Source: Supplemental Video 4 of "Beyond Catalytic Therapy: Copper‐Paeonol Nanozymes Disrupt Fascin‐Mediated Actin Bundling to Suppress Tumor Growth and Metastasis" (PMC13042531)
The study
The authors make nanoparticles from copper ions and the plant phenol paeonol (CuPaeNs), which have peroxidase-like activity, and test what they do to the growth, shape and movement of cultured tumour cells and to tumours in mice.

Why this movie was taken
It appears to be one of four live recordings of B16 mouse melanoma cells, seeded in 96-well plates, grown for 24 h, then given PBS, paeonol, CuCl2 or CuPaeNs and followed for a further 24 h on an Operetta CLS high-content imager. The caption and frames do not name the treatment, so which of the four this is remains unsure. Single panel: cells are grey to white on black; the paper names no dye or imaging mode for this assay. Coloured outlines and lines with arrowheads are overlays, apparently cell segmentation and tracks from the Harmony software; the colours are not explained and probably only separate individual cells. No clock or scale bar is visible; the frame interval is not stated.

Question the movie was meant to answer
How do B16 cells move, divide and cover the surface during the observation period under this treatment?

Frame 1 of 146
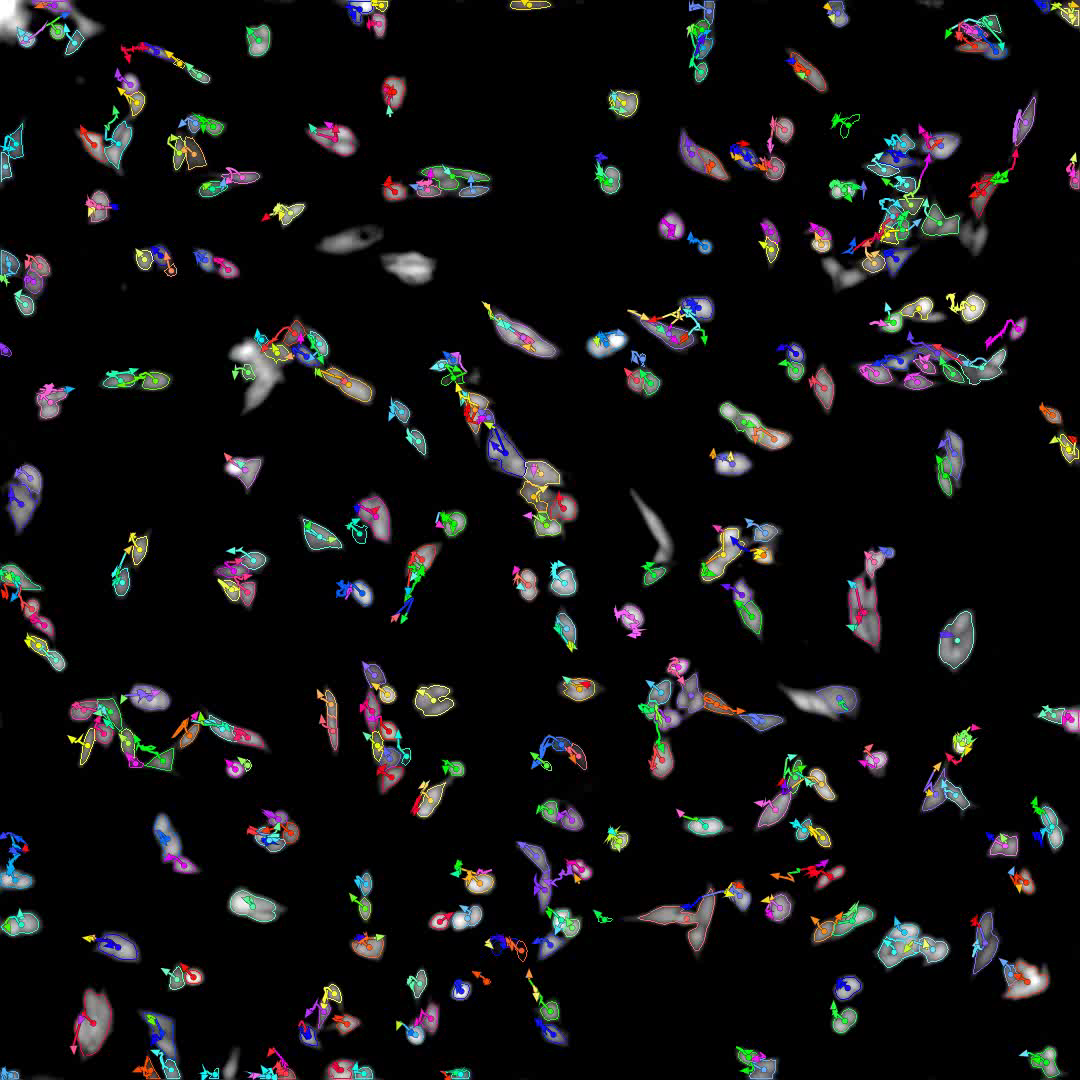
B16 cells are mouse melanoma cells that grow attached to the culture surface. Such cells generally crawl by pushing out an actin-driven front, gripping the substrate through integrin adhesions and pulling in the rear with myosin. They round up to divide, then respread, so a healthy sparse culture gradually fills its free space. The experiment asks whether treatment disturbs this. CuPaeNs have peroxidase-like activity and could turn the cells' own hydrogen peroxide into more damaging oxidants, while copper or paeonol alone might act differently and PBS should leave growth intact. Which of these this well received is not known.

At the start the population is well below confluence: most cells sit singly, in pairs or in short chains, with wide bare areas between them. Many are spindle-shaped or triangular with tapered ends, so they are attached and polarised, as motile cells usually are. Others are compact, round and brighter, probably because they are thicker; they could be entering division, loosely attached or dying, and one frame cannot separate these. The tracks are already drawn here, so they do not yet demonstrate movement, and several outlines sometimes share one elongated body, so outlines are an unreliable cell count.

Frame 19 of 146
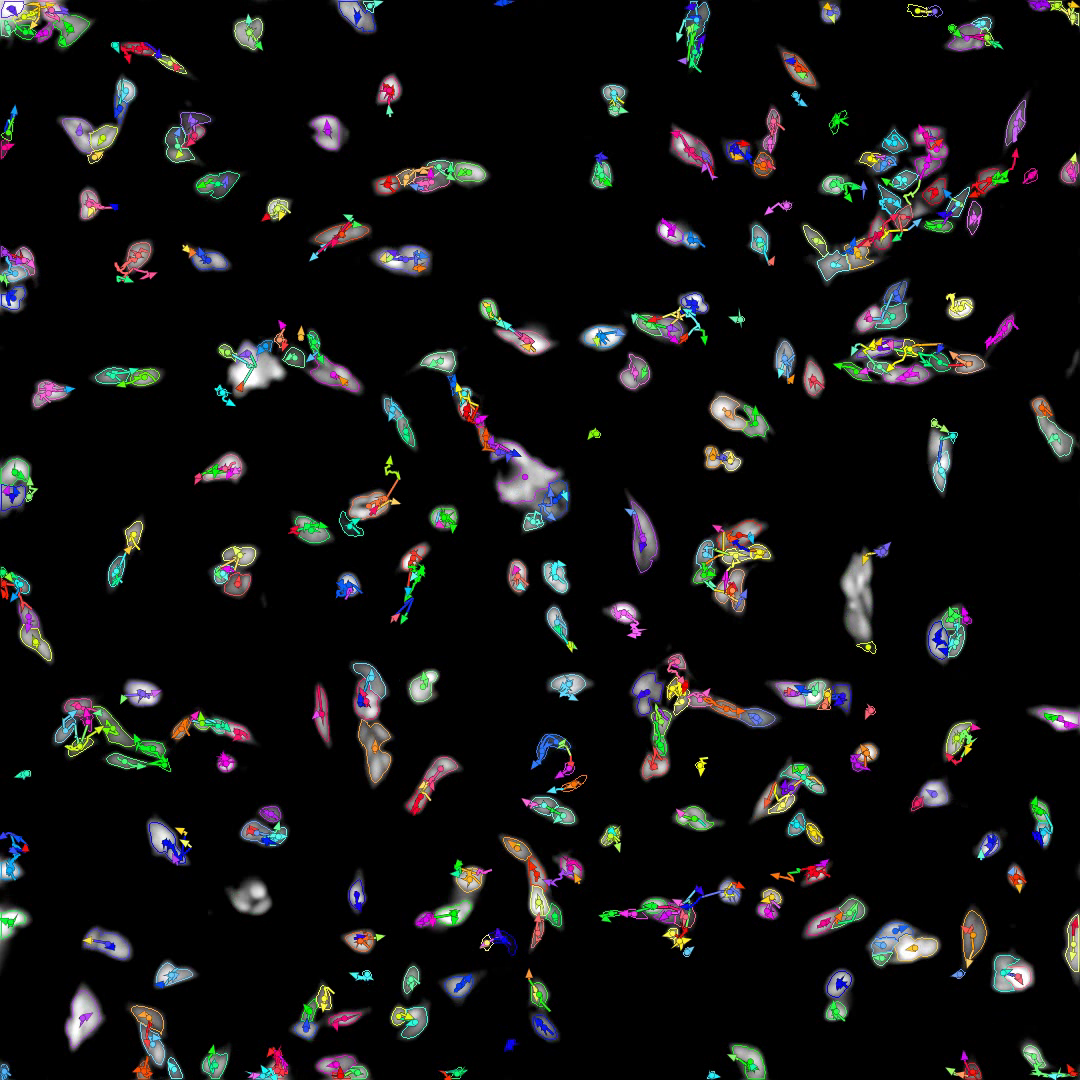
The B16 cells are mainly remodelling their shape where they sit rather than travelling: most single cells and pairs stay near their starting places while they stretch, shorten or turn, and the bare areas stay open. If the 146 frames span the 24 h of recording, this is about 3 h, long enough for protrusion and contraction to reshape a cell but short against a melanoma cell cycle.

One compact cell right of centre keeps a single body, then late in the interval becomes two small, touching round bodies. This is probably cytokinesis, although fragmentation of a dying cell could look similar; respreading of both halves would settle it.

At the lower end of the central chain, neighbouring cells draw together into a brighter, thicker mass with blurred borders. Contractility and cell-cell contact may be pulling them over one another, but partial detachment is also possible. Such compaction is local, so it does not yet indicate a population-wide toxic response.

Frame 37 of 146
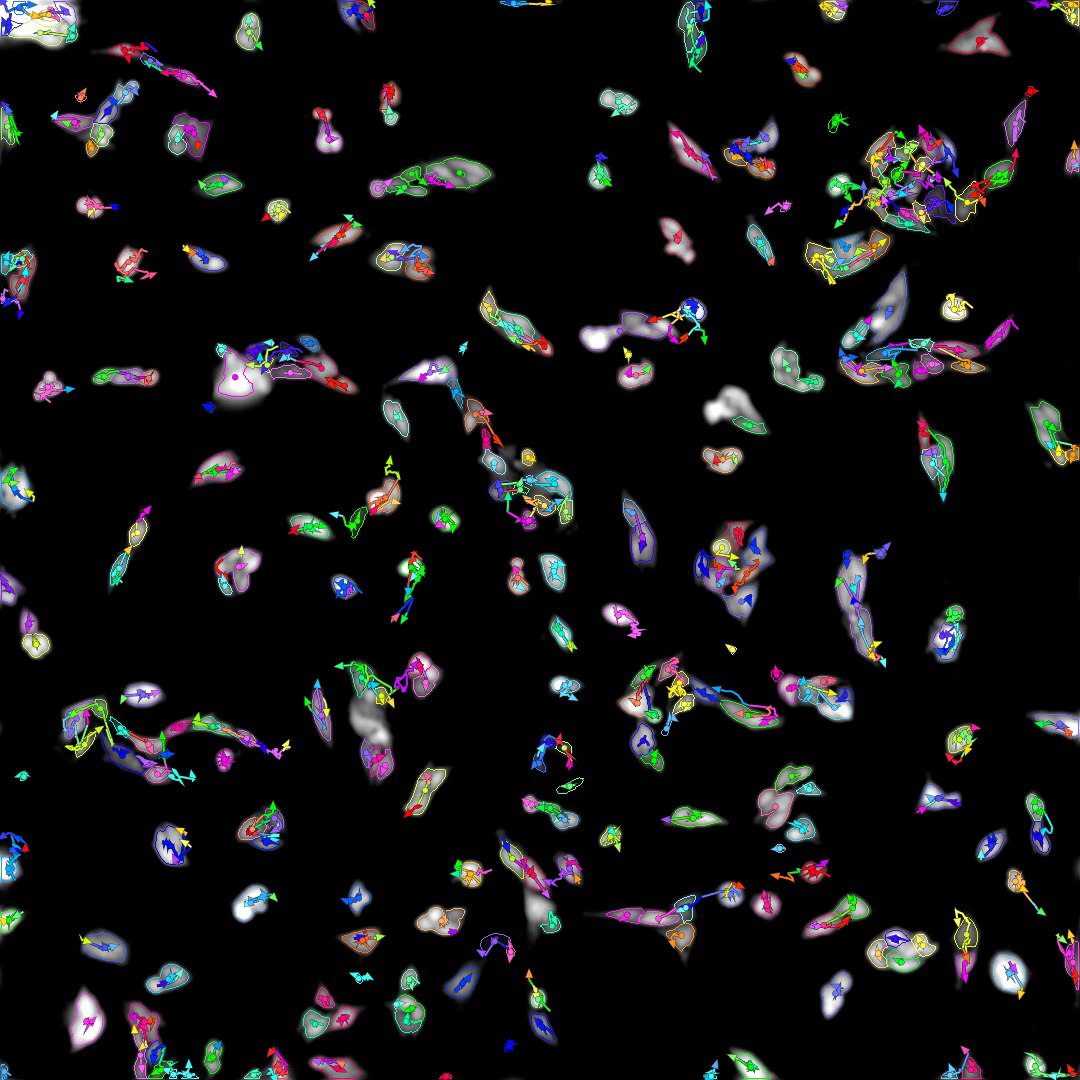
The B16 cells keep exchanging contacts with their neighbours, so the groups rearrange while most isolated cells hold their ground. The dense mass at the lower end of the central chain first gathers into a rounded clump, then loosens into thinner cells around a gap. This makes irreversible detachment or death of the whole mass less likely; contraction followed by renewed spreading fits better. The large upper-right group does the reverse: its stretched upper part draws into a round cluster and a gap opens from the cells below, as if actomyosin tension had outpulled weak junctions.

Right of centre, a spindle cell rounds early into a bright, two-lobed body that soon flattens and joins its neighbour. Rapid respreading suggests mitosis, although the lineage is then lost. The earlier doublet nearby remains compact, so its division is still unproven.

Bare areas persist, while the upper-left corner mass becomes much brighter, probably because cells are piling up. There is still no population-wide rounding or loss.

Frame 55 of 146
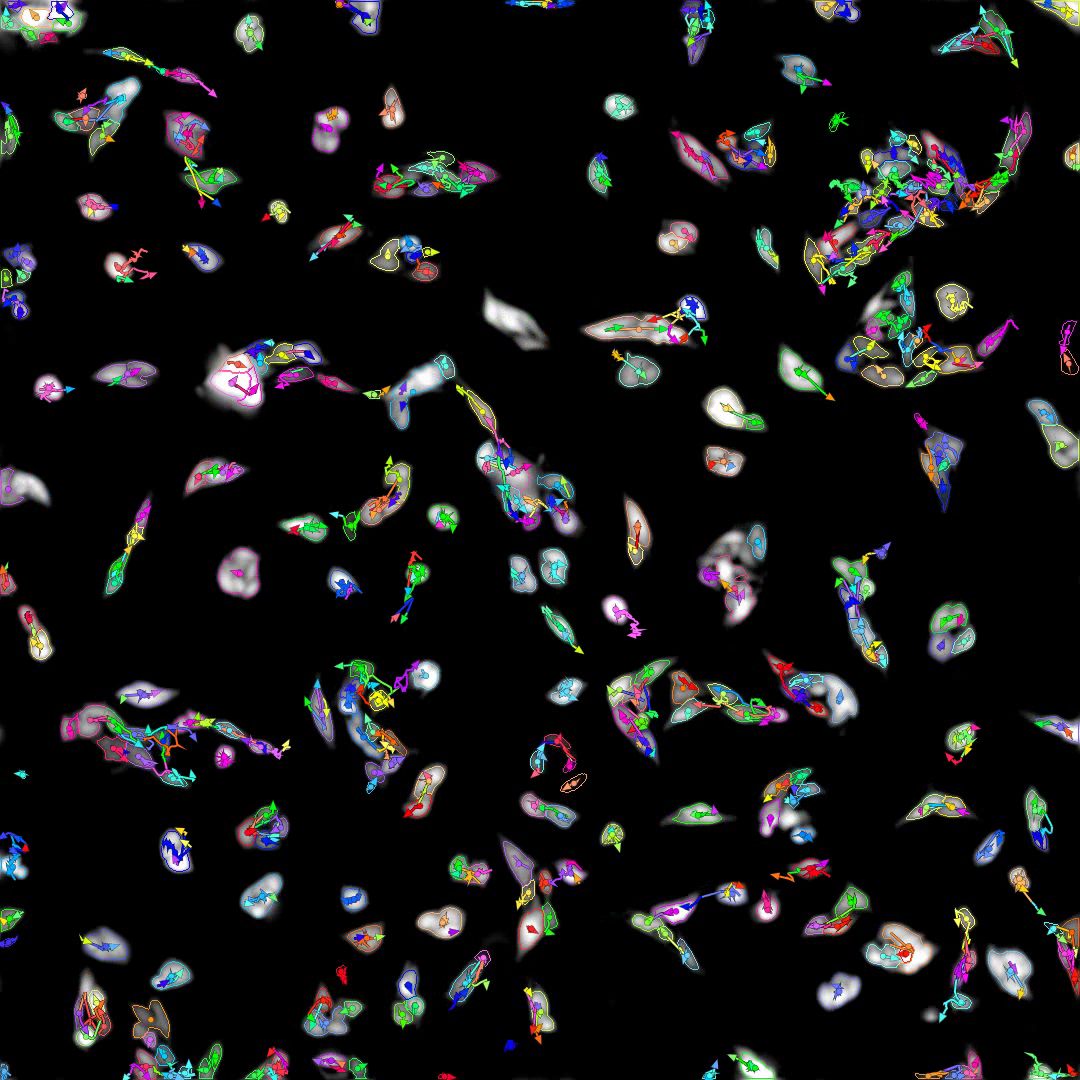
The B16 cells keep forming and breaking contacts without losing attachment as a population. The upper-right cluster loosens, spreads downward and closes the gap from the cells below, so the earlier separation was temporary. The lower end of the central chain does the opposite, filling its gap and thickening again, while a slender process from its upper end touches the tip of the group to its left. Such reversals fit weak adhesions that protrusion remakes and contraction strains.

Several compact cells respread: a bean-shaped cell below the large upper-right groups becomes a tapered spindle, which argues against compact shape always meaning death here. Near the lower-left corner, a bright compact body throws out several round lobes midway, then flattens into a ring of about four small bodies around a dim centre. More than two products make one simple division too little to explain it; piled cells spreading apart, perhaps with a division and blebbing among them, fit better, and the respreading argues against death.

The small cluster right of centre frays into a ragged crescent, possibly through retraction or local damage. Coverage edges up only slightly and bare areas persist, so any proliferation has not yet visibly filled the surface.

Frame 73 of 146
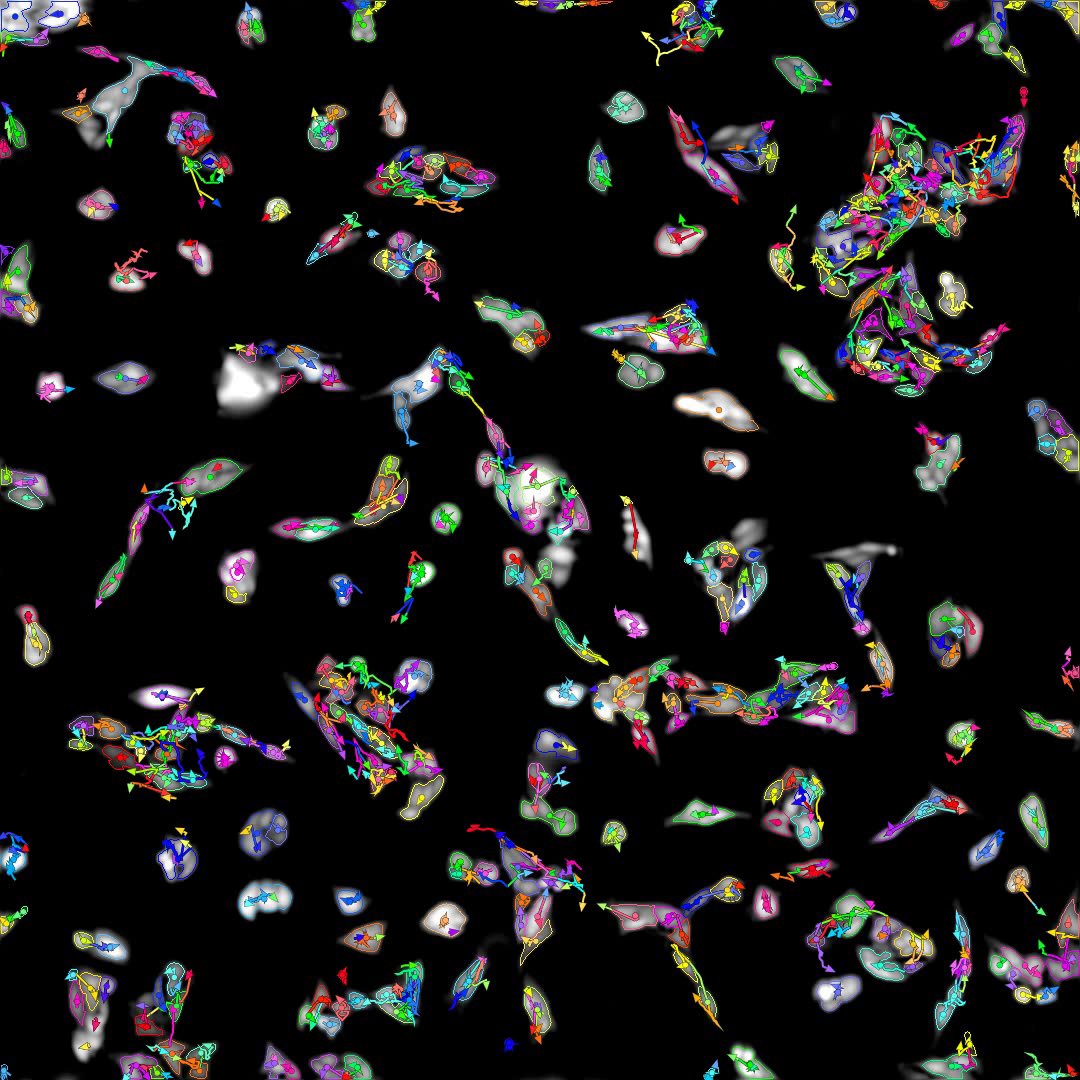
The B16 cells are now linking into larger networks, mainly by stretching and spreading at group edges while most isolated cells stay put. One cell of the pair below the central chain elongates to meet the spindle beneath it, and the row of groups farther down becomes nearly continuous. The two upper-right groups also broaden until they almost touch. Right of centre, a spindle-shaped body widens its upper end into a thin T-shaped front, probably actin-driven protrusion against a still-anchored rear.

The ragged crescent regathers into a multicellular cluster, then opens around a gap, so retraction now explains its earlier fraying better than lasting damage. Meanwhile, the lower end of the central chain thickens again into a bright dome, showing that contraction still competes with spreading.

Several solitary compact cells keep their shape throughout, about 3 h if the movie spans 24 h. That is long for normal mitosis, so they may be weakly spread or arrested. Wider groups suggest growth, but spreading and merging could produce much of it; large bare areas remain.

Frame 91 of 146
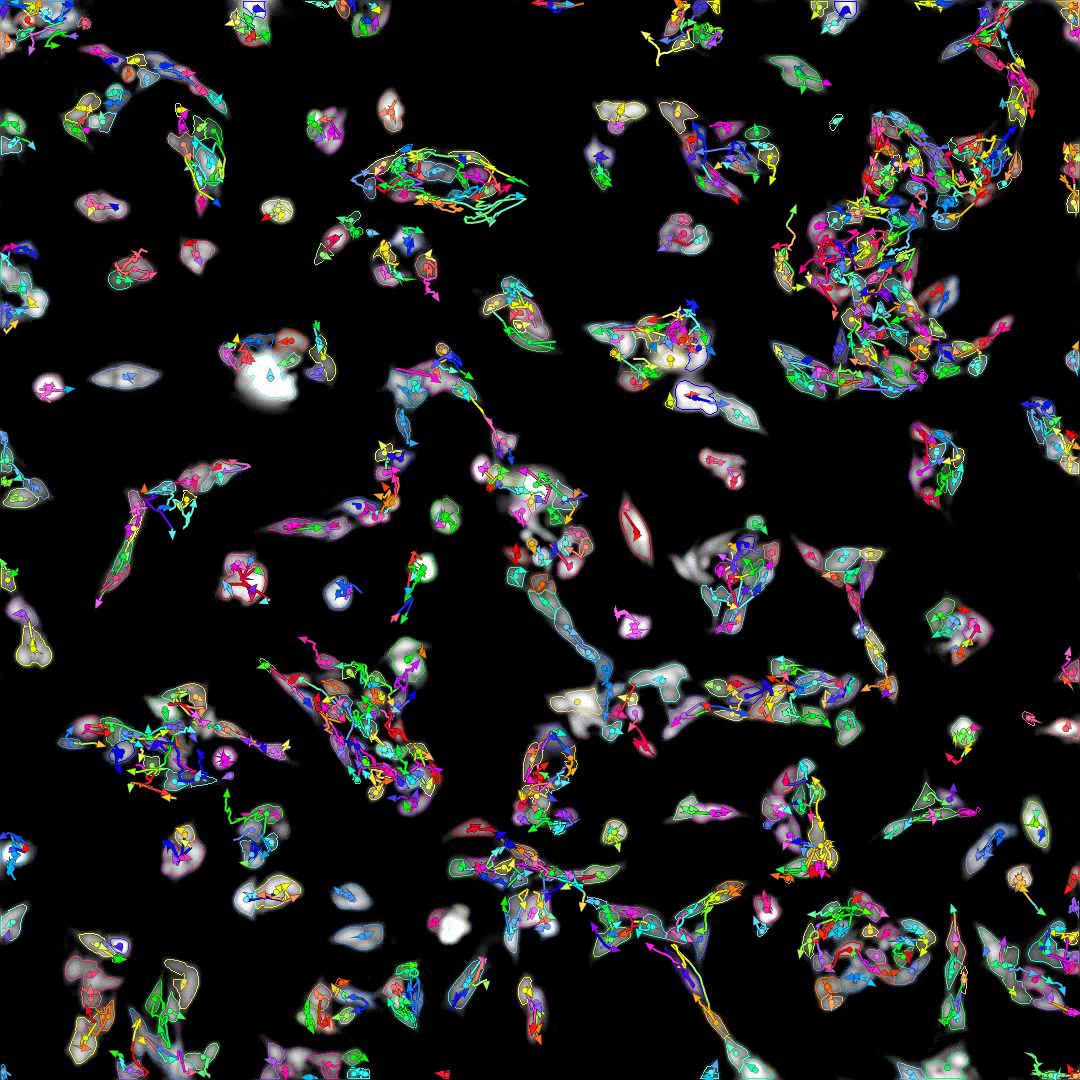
The B16 cells are consolidating their scattered contacts into continuous strands, probably because actin-driven spreading lets neighbours grip each other while the cell bodies stay largely in place. The spindle below the central chain lengthens downward around mid-interval and joins the row of groups beneath it, while the bright dome above loosens into smaller bodies, so contraction again gives way to spreading. The two upper-right groups fuse into one mass, whose upper edge stays linked to cells in the corner. The T-shaped cell's region becomes a cluster of several bodies connected downward, so its front did not simply pull it away.

Above centre, the bright elongated cell becomes lobed, then ends as a rounded bright body beside a flatter one. Division is plausible, though two overlapping cells sliding apart would look alike. Wider, fuller clusters make proliferation more likely, but merging confounds this.

The very bright mass left of the central chain stays thick instead of spreading, probably piled or loosely attached cells. Several solitary compact cells also remain static, so motility and growth differ between cells.

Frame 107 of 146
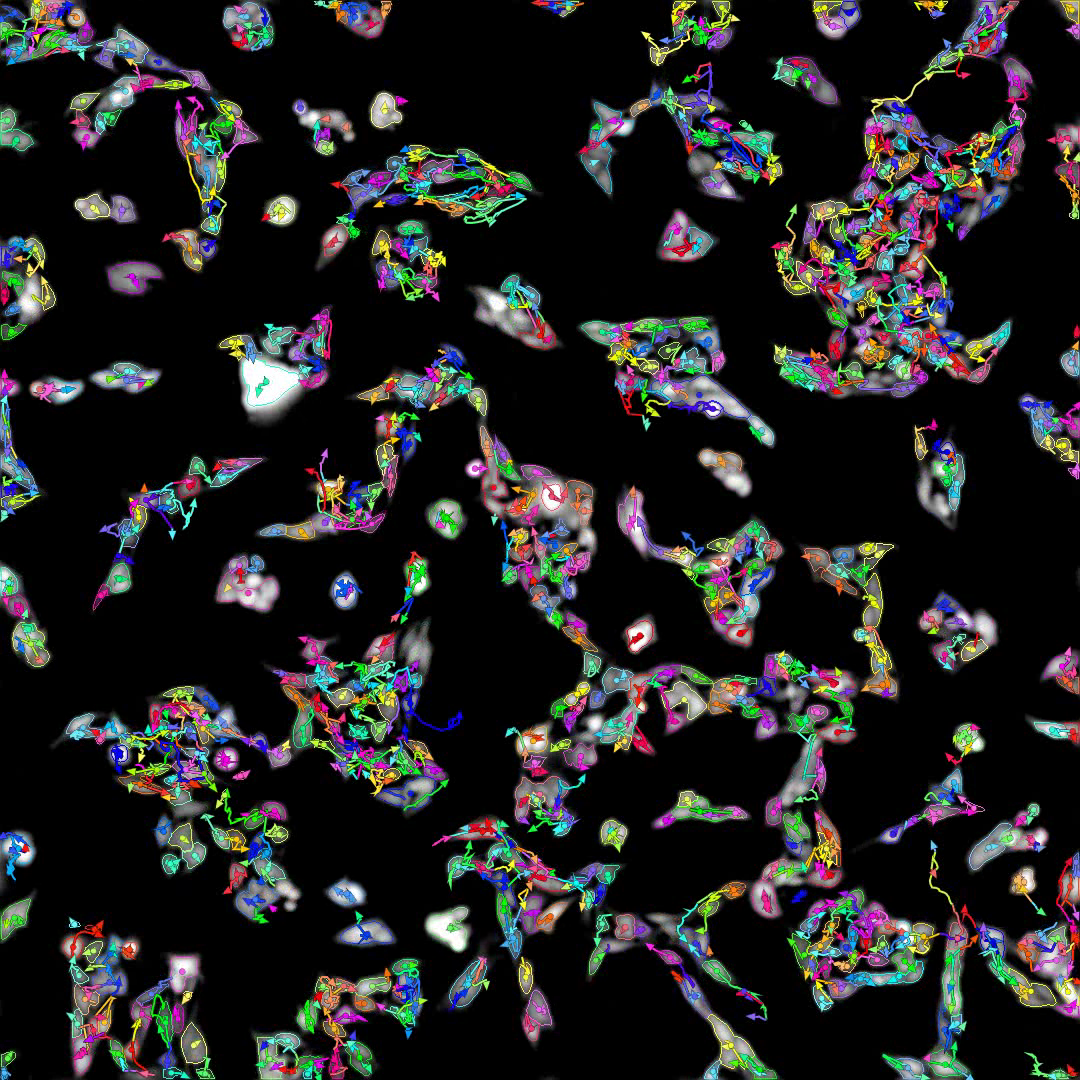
The B16 cells are turning separate groups into a coarse network, as edge cells stretch across gaps and grip neighbours. Below the row of groups, elongated cells now bridge to the next cluster, while the group lower left of centre meets its left-hand neighbour. The isolated spindle right of the central chain keeps its shape for most of the interval, then late on bends and reaches the formerly ragged cluster.

The lower end of the central chain spreads into a broad sheet around small openings, and shorter bodies replace much of the long strand below it. Division may contribute, but cells shortening and crowding in could do the same. The chain's upper junction parts and rejoins, so contacts remain weak under contractile pull.

Above centre, the rounded body flattens into the neighbouring group, making death unlikely but not proving division. The very bright mass becomes angular yet stays thick, and several solitary compact cells remain static. A few small clusters become knobbly, which could be division or blebbing. Overall, attachment and expansion continue, with much surface still bare.

